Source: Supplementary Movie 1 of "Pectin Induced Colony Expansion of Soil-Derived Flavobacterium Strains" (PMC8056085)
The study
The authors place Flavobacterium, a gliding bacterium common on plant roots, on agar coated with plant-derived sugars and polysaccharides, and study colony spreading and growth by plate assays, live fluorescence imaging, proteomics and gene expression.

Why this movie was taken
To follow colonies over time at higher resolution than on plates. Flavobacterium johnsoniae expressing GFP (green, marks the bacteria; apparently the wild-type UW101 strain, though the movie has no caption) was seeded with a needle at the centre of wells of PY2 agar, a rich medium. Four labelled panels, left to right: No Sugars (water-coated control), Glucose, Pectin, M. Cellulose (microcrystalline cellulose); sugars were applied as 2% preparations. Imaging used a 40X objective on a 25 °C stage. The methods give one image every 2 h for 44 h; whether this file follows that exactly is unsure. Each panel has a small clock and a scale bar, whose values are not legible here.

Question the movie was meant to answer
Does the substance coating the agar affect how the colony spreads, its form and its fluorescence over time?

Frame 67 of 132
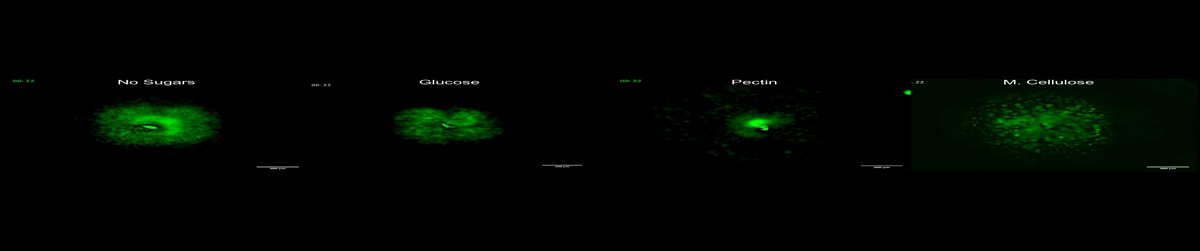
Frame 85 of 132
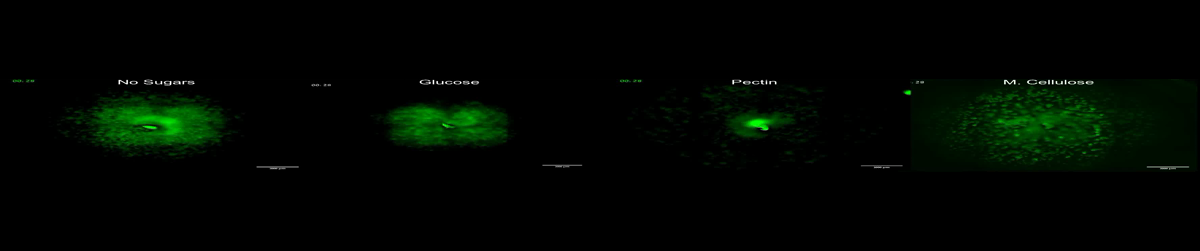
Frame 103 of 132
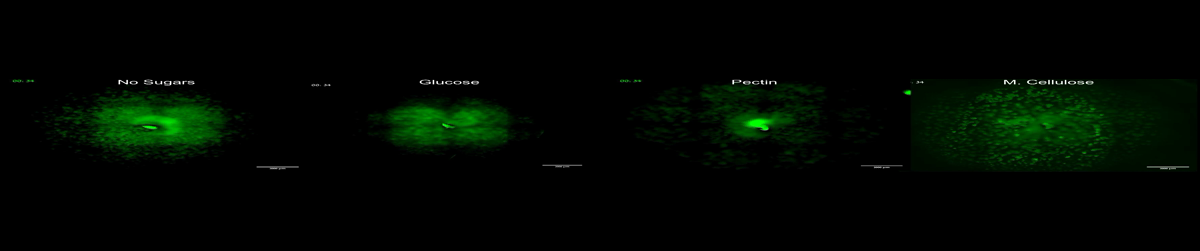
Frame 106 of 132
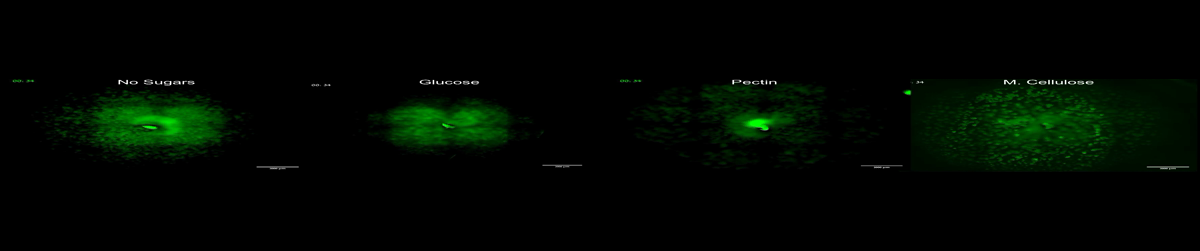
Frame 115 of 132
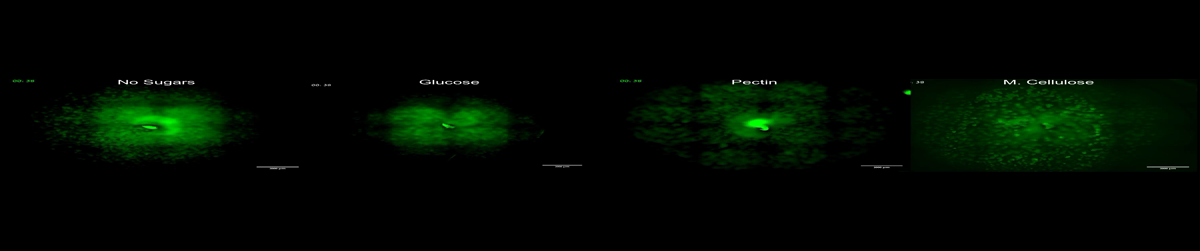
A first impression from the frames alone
Pectin cells claim distant ground as sparse groups, wait, then brighten in place. Seen: from about 18 h (frame 57) faint, separate patches appear, reach their near-final extent by about 24-26 h (frames 75-79), change little to about 30 h (frame 94), then brighten where they are and merge into a mottled mat by 42 h. Spreading and biomass gain are therefore separated by several hours, while on water the detached patches are filled in sooner. Inference: gliding pioneers may settle first and multiply only after a local change, such as induction of pectin-degrading enzymes, release of usable oligomers or softening of the coating. Alternatives: sub-threshold pioneers that left much earlier and grew into view, a detection threshold that makes steady exponential growth look like a wait, or later arrivals. One colony, a saturated core and tile shading limit the claim.

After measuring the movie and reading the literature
Bacteria on pectin spread, slow, then fill in
On pectin-coated agar, gliding bacteria cover wide ground by about 24 hours, gain little brightness for some 6 hours and then brighten strongly; the paper itself reports this two-phase growth, and its figure suggests that the movie's dark display makes the ground look emptier than it was.

What speaks against the finding. The movie's black level is clipped, and Fig. 3A shows what appears to be the same pectin well at a stated 32 h as a nearly continuous mat, where the movie at 32 h shows separate patches on black. So 'sparse groups' may be partly a display effect, unless the figure time is wrong. The wait is not uniform either: of 82 outer patches, 39 stayed within 25% between 24 and 30 h, 23 fell and 20 rose. In Fig. 3D pectin slows to roughly a quarter of its peak rate and does not stop.

What stands. In this one well, leftward reach goes from 34 px at 18 h to 126 px at 24 h and only 136 px at 42 h. All 82 of 82 patches rise faster after 30 h than between 24 and 30 h. The outer field measured without picking patches is 2.5-3.2 at 24-30 h and 24.7 at 42 h. The pattern stays in place over the pause, r 0.77-0.97 in four tiles, and gaps then fill as well. Picking patches at 42 h lowers the fast-slow-fast share to 74 of 127, so the timing claim is for the field as a whole, not for each patch.

Is it special to distant pectin ground? No within the well: all 8 of 8 pixel groups, lit first at 12-26 h, re-accelerate at 32-38 h. Water and cellulose also show a minimum and a second rise in 8 of 8 groups, glucose only weakly. But outside the dense colony on water no comparable pause is seen, which supports the first reader's contrast in part. One well per coating cannot settle it.

Cause: untested. Local induction of pectin use, a medium switch, and focus or lamp changes all remain. One unclipped corner stayed constant, which argues only against rescaling in the cellulose panel. Pectin-use proteins were measured only at the end.

In print. The source paper states the finding in its abstract, ties two-phase growth to this movie and says it also occurs without pectin, plots it in Fig. 3C,D,G, and proposes pioneers and settlers. Nearest other opened work: PMC7807042, two stages in reverse order; PMC8481357, moving microcolonies.

Verdict: timing confirmed in one well, sparseness uncertain, mechanism untested, already in the source paper.

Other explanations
1. Shared well or plate cause (medium nutrient run-down and switch, oxygen, temperature, focus, lamp). For: slowdown and second rise in 8/8 pixel groups on each of water, pectin and cellulose, with minima at 22-32 h (to 34 h on cellulose) and second peaks at 32-38 h; Fig. 3D trough near 30 h in most treatments. Against: glucose and the outer ground on water lack a clear pause; pectin starts earlier; the flat 13.7-14.1 corner argues against a scaling change but may be mainly camera offset, so lamp and focus stay untested. About 40% as a contributor.
2. Black clipping hides early settlement and filling. For: zeros fill three panels; Fig. 3A's fuller mat at 32 h. It explains the sparse look, about 60%, but not the slow stretch then rise, about 7%.
3. Later arrivals or movement between patches. For: gaps fill; 23 of 82 patches lost over 25% while 20 gained. Against: pattern persists, r 0.77-0.97. About 30% as a contributor.
4. Spread ends at the well, coating or imaging edge. For: smooth round final border in movie and Fig. 3A. No edge image to test it; about 50%.
5. Exposure or display change at about 30 h. Against: unclipped corner constant (cellulose only). About 5%.

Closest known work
Nearest: PMC8056085 (source, opened): same movie, same two-phase reading, same pioneer-settler idea. Left as new: only the per-patch and per-pixel counts, which narrow the claim.
PMC7807042 (opened, passages): F. johnsoniae on soft agar with glucose also spreads in two stages, but growth first and gliding second.
PMC8481357 (opened, passages): F. johnsoniae microcolonies under oil move, merge and disperse within 24 h; here the pattern largely stays put after 24 h.
PMC7918930, PMC8269157 (search abstracts only): thin spreading films on PY2 agar; no pectin or pause in what was shown.
PMC5296600 (search abstract opening only): Bacillus subtilis swarmers lead and multiply.
Cremer 2019 and Liu 2019 (E. coli pioneers and settlers) are known only through the source's citation.

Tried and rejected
Threshold-only account of the pause: not favoured, since the unselected outer mean is also nearly flat and then rises. Patch-selection bias: tested; the late rise survives, but the fast-slow-fast share drops from 94/96 to 74/127 when patches are picked at 42 h. Spliced frames: in-between frames are near-duplicates; 2 h steps used. Scale bar: only text caught, so no micrometre values. Rightward pectin reach: caught the scale bar, discarded. Edge blob as light reference: my box missed it. Other cellulose background boxes rose late (for example 9.4 to 15.3), which may be cells or haze, so only the top-right corner was flat. Growth rates: not fitted because black is clipped. Earlier wording that the wait is equal for all patches: withdrawn.

